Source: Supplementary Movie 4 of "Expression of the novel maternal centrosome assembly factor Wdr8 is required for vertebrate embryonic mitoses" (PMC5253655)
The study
The authors use CRISPR–Cas9 to inactivate the gene for Wdr8, a WD40 repeat protein, in the medaka fish (Oryzias latipes). They inject mRNAs encoding normal or altered human WDR8 into one-cell zygotes and follow the early cleavage divisions.

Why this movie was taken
It is part of a structure–function test of the WD40 domains. The zygote comes from Wdr8−/− parents, so it lacks both maternal and zygotic Wdr8. It was injected with mRNA for EYFP-196/197AA, human WDR8 with tryptophan 196 and aspartate 197 in one WD40 domain changed to alanine. Green is the EYFP tag, showing where the altered protein is. The paper does not say what the grey signal is. Single panel; live confocal imaging (20× water objective), maximum projections of z-stacks with 2–3 µm steps, starting from the two-cell stage. Images were acquired every 37–49 s, but the 37 frames in this file may be a subset; no clock or scale bar is visible in the frames seen.

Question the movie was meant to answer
Where is the altered protein in living blastomeres, does this change over time, and how do the blastomeres divide?

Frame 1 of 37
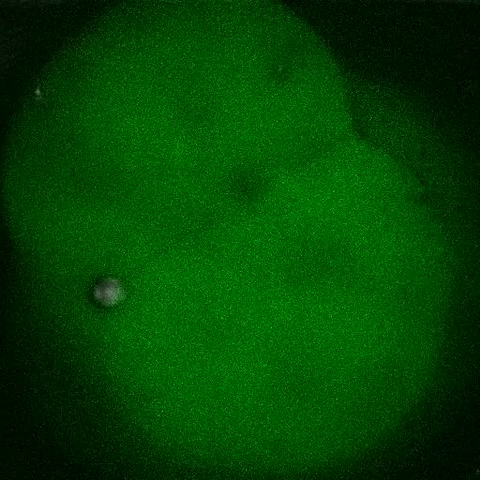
This is a medaka embryo at the two-cell stage: two very large blastomeres sit side by side, their boundary marked by an indentation at the edge and a faint, dimmer band between them. Early fish blastomeres cycle rapidly between DNA replication and mitosis with little or no new transcription, relying on proteins and mRNAs stored in the egg. In each cycle, paired centrosomes must gather pericentriolar material, nucleate microtubules and build a bipolar spindle, whose asters then help position the cleavage furrow. In other work, WDR8 is a centrosomal and satellite protein that partners with SSX2IP and supports spindle poles. This embryo has no Wdr8 of its own, so the injected human protein must do the job, and the experiment asks whether it can with W196 and D197 changed in a WD40 domain.

For now, the mRNA has evidently been translated, and EYFP-196/197AA fills the cytoplasm of both blastomeres almost evenly. No convincing paired foci stand out as centrosomes, though weak ones could be lost in this noisy projection. Nuclei and spindles are not resolved, so the cell-cycle phase is uncertain. The round grey body lacks EYFP enrichment; it is possibly a droplet or polar body, but its identity is unknown.

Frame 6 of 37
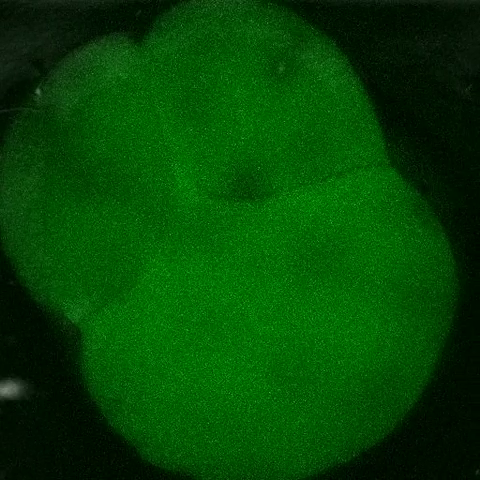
One blastomere is starting the second cleavage while its sister shows no clear furrow. A notch cuts into the outer margin of the first cell, and by now a faint line runs from it toward the dim gap at the embryo's centre, roughly across the first cleavage plane. An actomyosin ring, positioned by spindle asters, probably drives this ingression. Normal early medaka cleavages are nearly synchronous, so the lag could reflect faulty spindle or centrosome function, but it may be only a short delay or a furrow hidden by the projection.

The first-cleavage boundary also sharpens as the sister cells round up and their margins tighten, with the peripheral EYFP haze receding. EYFP-196/197AA stays diffuse throughout the cytoplasm, with no convincing paired foci even as one cell divides, consistent with poor centrosomal recruitment.

The grey body drifts steadily away from the blastomeres, making a polar body less likely; it is probably an oil droplet moving over the yolk.

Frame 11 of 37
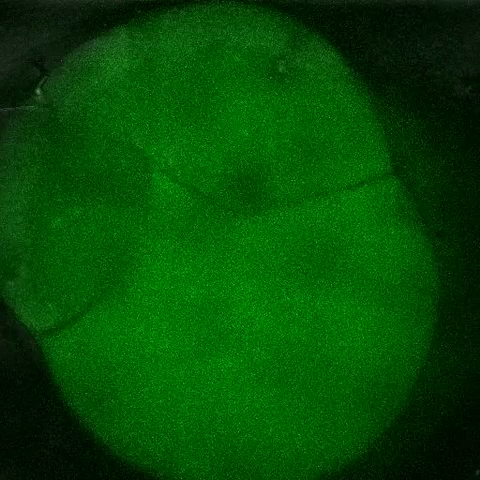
The blastomeres are spreading and pressing together after their rounded phase, but the large sister has still not divided. The notch in the dividing cell's outer margin flattens out almost at once, the outer clefts of the first-cleavage boundary become shallower, and EYFP haze returns at the periphery. This probably reflects falling cortical tension and growing cell contact as mitosis ends.

Loss of the notch could mean that the daughters sealed together or that the furrow regressed. A boundary persists near the centre, but I cannot trace it to the outer edge, so complete cytokinesis is not established. The other contacts darken into sharper lines, consistent with membranes separating the EYFP-filled cytoplasm. The large cell's continued lack of a furrow strengthens the case for asynchronous or failed cleavage, although its spindle is unseen.

EYFP-196/197AA remains mostly diffuse. Faint brighter grains now appear in the smaller dim cell, but they are too new and close to noise to call centrosomes.

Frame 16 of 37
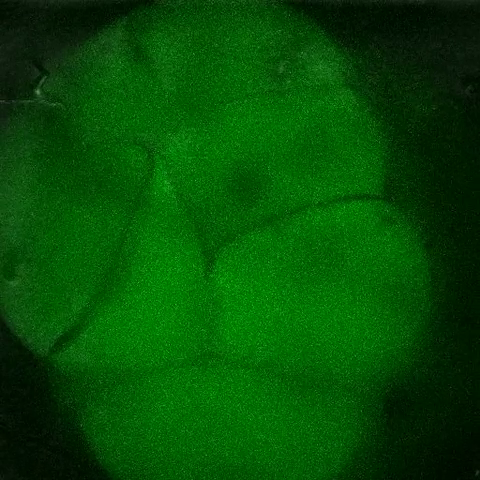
The large blastomere is now cleaving along more than one plane at once, instead of pinching into two. A furrow deepens inward from its inner corner, and a second, transverse furrow then sharpens across the cell. Together they form a T that outlines three domains rather than two daughters. The upper cell also gains a faint new line near one margin and a notch at another, close to where its earlier notch had flattened. Extra asters, from fragmented or surplus centrosomes, could specify such furrows, and the large cell's missed cleavage may have left it with doubled nuclei and centrosomes. Sealing of the new cells is not yet shown.

Just as the corner furrow appears and before the transverse one does, EYFP-196/197AA briefly gathers into small foci in the dim, upper and large cells, then fades into diffuse cytoplasm within two or three frames. Only two well-separated foci are evident in the large blastomere, as an ordinary pair of spindle poles would give, so extra poles remain a guess; fainter or deeper ones could be missed. The dim cell's grains I earlier treated as near noise were therefore probably real, perhaps mitotic centrosomes, suggesting that the altered protein's recruitment is weak and transient rather than absent.

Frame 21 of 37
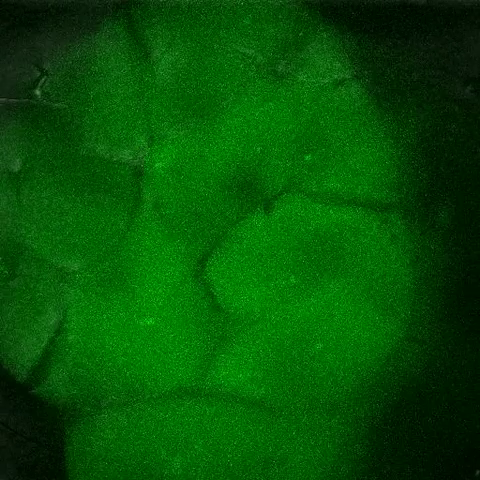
The blastomeres are probably entering another division, and EYFP-196/197AA gathers into foci as they do so. At first the cells settle: the T-shaped furrows darken and straighten into continuous boundaries, suggesting real partitions, though sealing remains unproven. Faint grains then appear in the upper cell, followed by brighter foci in several blastomeres, including a compact, perhaps double spot in the wedge-shaped cell and separate spots in its large neighbour. Their return across cells, just as the cortex changes, fits mitotic centrosomes gathering pericentriolar material. The altered protein can therefore still be recruited, but feebly: the foci reach only about 1.2 to 1.5 times the surrounding cytoplasm and were absent between the two bursts. In the study's companion movie, intact EYFP-WDR8 forms larger spots, about twice as bright as the cytoplasm, that persist in the blastomeres through most of the cycle. These spots cannot show how many poles each spindle has.

Almost simultaneously, straight contacts buckle. The dim cell gains a new dividing line, and the large neighbour's inner margin indents into lobes, probably through cortical contraction and furrowing. The wedge's boundary with the upper cell fades, which could mean furrow regression or simply overlapping cells in the projection.

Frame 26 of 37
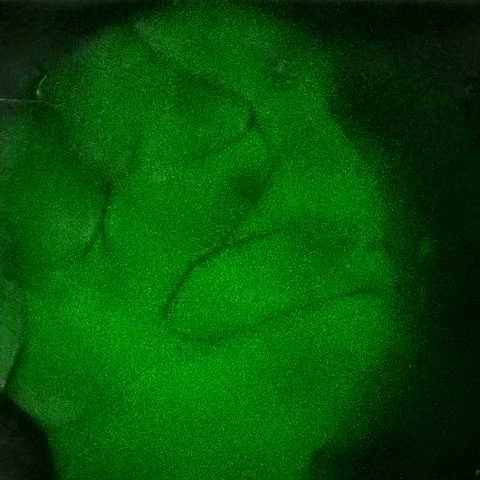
The blastomeres are carrying this division through toward cytokinesis, but as new furrows advance, most of the T-shaped partition from the previous round disappears. EYFP-196/197AA foci fade first: the wedge-shaped cell's spot vanishes almost immediately and the upper cell's soon after, leaving diffuse signal as furrows extend. This order strengthens the case for mitotic centrosomes that release the protein on exit from mitosis.

The large neighbour's inner indentation then lengthens into a furrow that reaches the outer margin, outlining a narrow, tongue-shaped domain. Several lines, including an oblique one running in from its edge, divide the upper cell almost simultaneously, so the cell-cycle clock still drives several blastomeres together. Their uneven, angled partitions fit misplaced or extra spindle poles, though no spindles are visible.

Meanwhile, the large neighbour loses its boundary with the lowest cell, leaving an outer notch. The wedge's boundary with the lowest cell briefly gapes into a deep cleft, then closes to a faint line at the outer margin, and the lower end of the furrow between wedge and neighbour fades too. The wedge, the lowest cell and the part of the neighbour beneath the tongue now look like one continuous territory. These furrows may have regressed, which could leave a cell with several nuclei and surplus centrosomes; alternatively, the cells may have slid over each other in the projection.

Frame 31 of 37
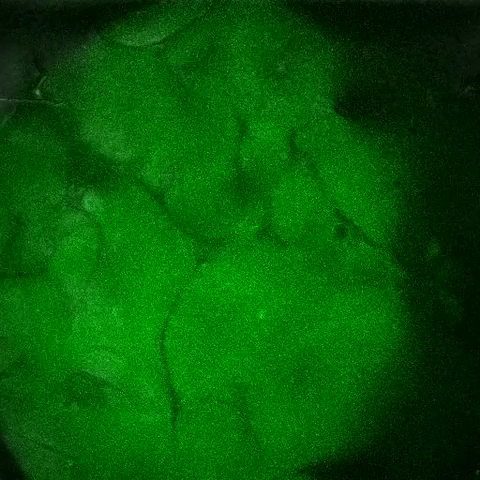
The blastomeres have entered another round of division, and one partition from the last round is failing. After a brief quiet phase, EYFP-196/197AA gathers almost at once into foci in several cells, including close pairs, then fades in most of them as the cortex remodels. This third burst, again preceding furrowing, makes cell-cycle-dependent recruitment to mitotic centrosomes more convincing. It follows the second by about eight frames, the same gap as between the first two.

As the foci appear, the furrow between the tongue-shaped domain and the joined lower territory breaks up from the middle and soon disappears, apart from a trace near the outer margin. It probably regressed before sealing, although overlap in the projection could mimic this. The merged territory keeps a bright focus longest. It may now hold extra nuclei and centrosomes, but only one cluster is evident.

Elsewhere, the upper region splits into small, uneven lobes as a notch deepens at its outer edge. New furrows enter the lower cells: the tongue's inner margin lengthens toward the embryo's lower edge and begins to repartition the joined territory. Division therefore continues, but its partitions remain irregular, consistent with incomplete rescue by the altered protein.

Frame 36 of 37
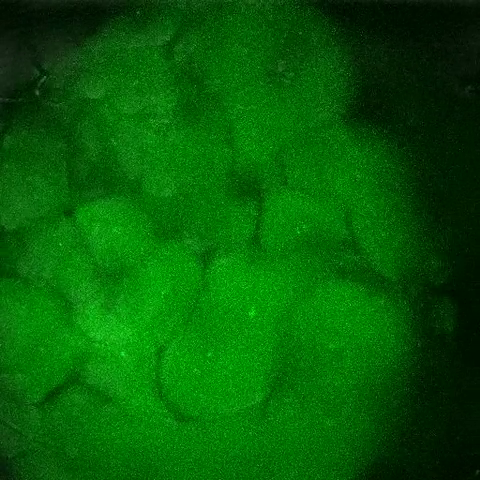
The blastomeres finish this round of cleavage, then begin another recruitment cycle. EYFP-196/197AA first disperses from the merged territory's lingering focus. A new furrow then splits that territory into a rounded central cell and a large neighbour, so the earlier regression did not block further cleavage. Another furrow cuts across the lower region, and the upper lobes settle into clearer but unequal cells, probably as the cortex relaxes and contacts lengthen.

By the end, foci reappear abruptly in several cells: a close pair in a small angular cell beside the central cell, and one bright and one fainter, well-separated spot in the central cell. This fourth burst, again about eight frames after the last, strengthens the case for cyclic recruitment to mitotic centrosomes. The central pair could mark two spindle poles with unequal protein, but the spindle is unseen. Meanwhile, the newest central boundary blurs into a broad, dim band, through either cell overlap or weakening, so sealing remains unproven. The altered protein can therefore find probable centrosomes, but its foci are still small, short-lived and little brighter than the cytoplasm, far short of the lasting spots that intact EYFP-WDR8 makes in the companion movie. Weak recruitment, loss of some other activity, or both could explain why divisions stay irregular.

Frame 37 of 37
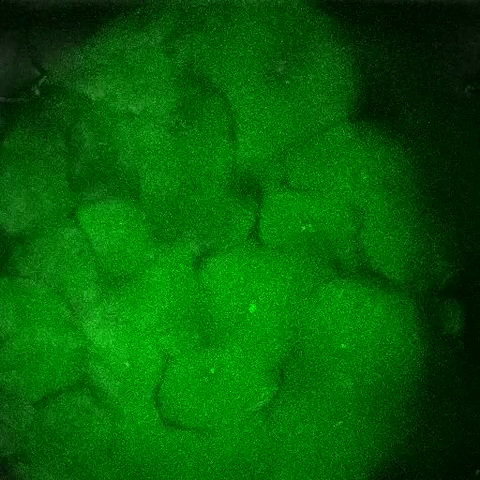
The blastomeres are moving further into mitosis, and their centrosomes are probably accumulating more EYFP-196/197AA. The central cell's bright focus becomes larger and its fainter partner stronger, while spots appear in the large neighbour and in an outer cell. The small angular cell's close pair persists as a broader cluster, though the focus in the lower region beyond the central cell dims, so the cells are not perfectly in step.

The central foci also move apart, their spacing growing by about a quarter in one frame. This would suit centrosome separation or a lengthening spindle, but the central cell's lower margin shifts the same way as the lower focus, so cell movement may explain part of it. The two spots still differ in brightness, hinting at unequal recruitment unless depth is responsible.

Meanwhile, several margins turn wavy or angular, probably as the cortex stiffens before furrowing. The central cell's inner margin loses its sharp line between the two foci, where a broad, dim indentation forms: perhaps an early furrow between the poles, perhaps another boundary giving way. Its boundary with the large neighbour also stays largely indistinct. The movie ends before this division resolves: it shows that the altered protein weakly reaches probable centrosomes, but not whether these spindles are bipolar.

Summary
Early medaka blastomeres divide on stored maternal supplies. In each mitosis, centrosomes gather pericentriolar material and build spindles, whose asters help position cleavage furrows. This embryo lacks its own Wdr8 and relies on EYFP-196/197AA, which stays mostly cytoplasmic. From two cells (frame 1), one blastomere furrows by frame 6 while its large sister shows no furrow. Between frames 11 and 16 the sister forms T-shaped furrows outlining three domains. Small EYFP foci appear in bursts, around frames 11–14, 19–22, 27–32 and 36–37, and are almost absent in between. The three earlier bursts fade as the cells cleave, fitting cyclic recruitment to mitotic centrosomes. Furrowing continues in every round, giving unequal blastomeres, while most of the T-shaped partition disappears (frames 22–25) and a newer furrow follows it (frames 28–29).

If no frames were skipped, the movie lasts about 22–29 minutes and bursts recur every 5–7 minutes. Normal medaka cleavage cycles take about 30–36 minutes [PMC10834446], so this file is probably a subset. If these cycles run at the normal pace, each eight-frame burst interval is one cycle and each step is about four minutes; frame numbers are the safer clock.

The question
The movie answers the question largely, though without a spindle. The altered protein is mainly diffuse in the cytoplasm (frame 1) and repeatedly concentrates in small foci around division (frames 12, 20–21, 28–31, 36–37), so its location changes with the cell cycle. The foci are probably centrosomes, but no second marker confirms this. Recruitment looks weak: most foci reach about 1.2–1.5 times the nearby cytoplasm (1.6 at most) for a few frames. In the study's companion movie of a rescued Wdr8−/− zygote, intact EYFP-WDR8 makes much larger spots, about twice the cytoplasm, that persist through most of the cycle. EGFP alone makes no such foci, so the WDR8 part still targets them. Expression and display may differ between movies, so this comparison is approximate.

The blastomeres keep dividing, but asynchronously at first, with multiple furrows (frame 16), unequal cells and apparent furrow regression (frames 22–29). Unequal blastomeres alone prove little, because many normal medaka embryos cleave asymmetrically and still hatch [PMC3131289]. The lost boundaries are stronger evidence, and they resemble the companion Wdr8−/− zygote given only EGFP, whereas intact EYFP-WDR8 supported four regular cells. This suggests that the altered protein does not fully restore normal cleavage. Spindles and chromosomes are unseen, so the movie cannot show whether spindles are multipolar or how the defect arises.

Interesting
1. The large sister apparently misses one cleavage, then forms several furrows together (frames 6–16). A failed cytokinesis could have doubled its centrosomes, or its spindle could have had extra poles, yet only two separated foci are evident in it at frame 12. I am fairly confident of the furrow pattern but not of its cause. Co-imaging tubulin, histone and a centriole marker would distinguish these.

2. Furrows appear to regress (frames 22–29), yet the merged territory cleaves again by frame 36. The cell cycle may continue despite failed cytokinesis, allowing nuclei and centrosomes to accumulate. Confidence is moderate, because overlapping cells in the projection could mimic fusion. A membrane marker viewed in single z-planes, with dye injected into one cell, would test sealing.

3. The altered protein reaches its foci only briefly before furrowing, whereas intact protein stays on them. The WD40 change may weaken binding, so that only the large mitotic centrosome holds enough protein to be seen, or the centrosomes themselves may be poorly assembled. Confidence is moderate, since depth and expression could contribute. Volumetric measurement against a co-expressed centriole marker, at matched expression of normal and altered WDR8, would test this and also whether the unequal pair at frames 36–37 is real.

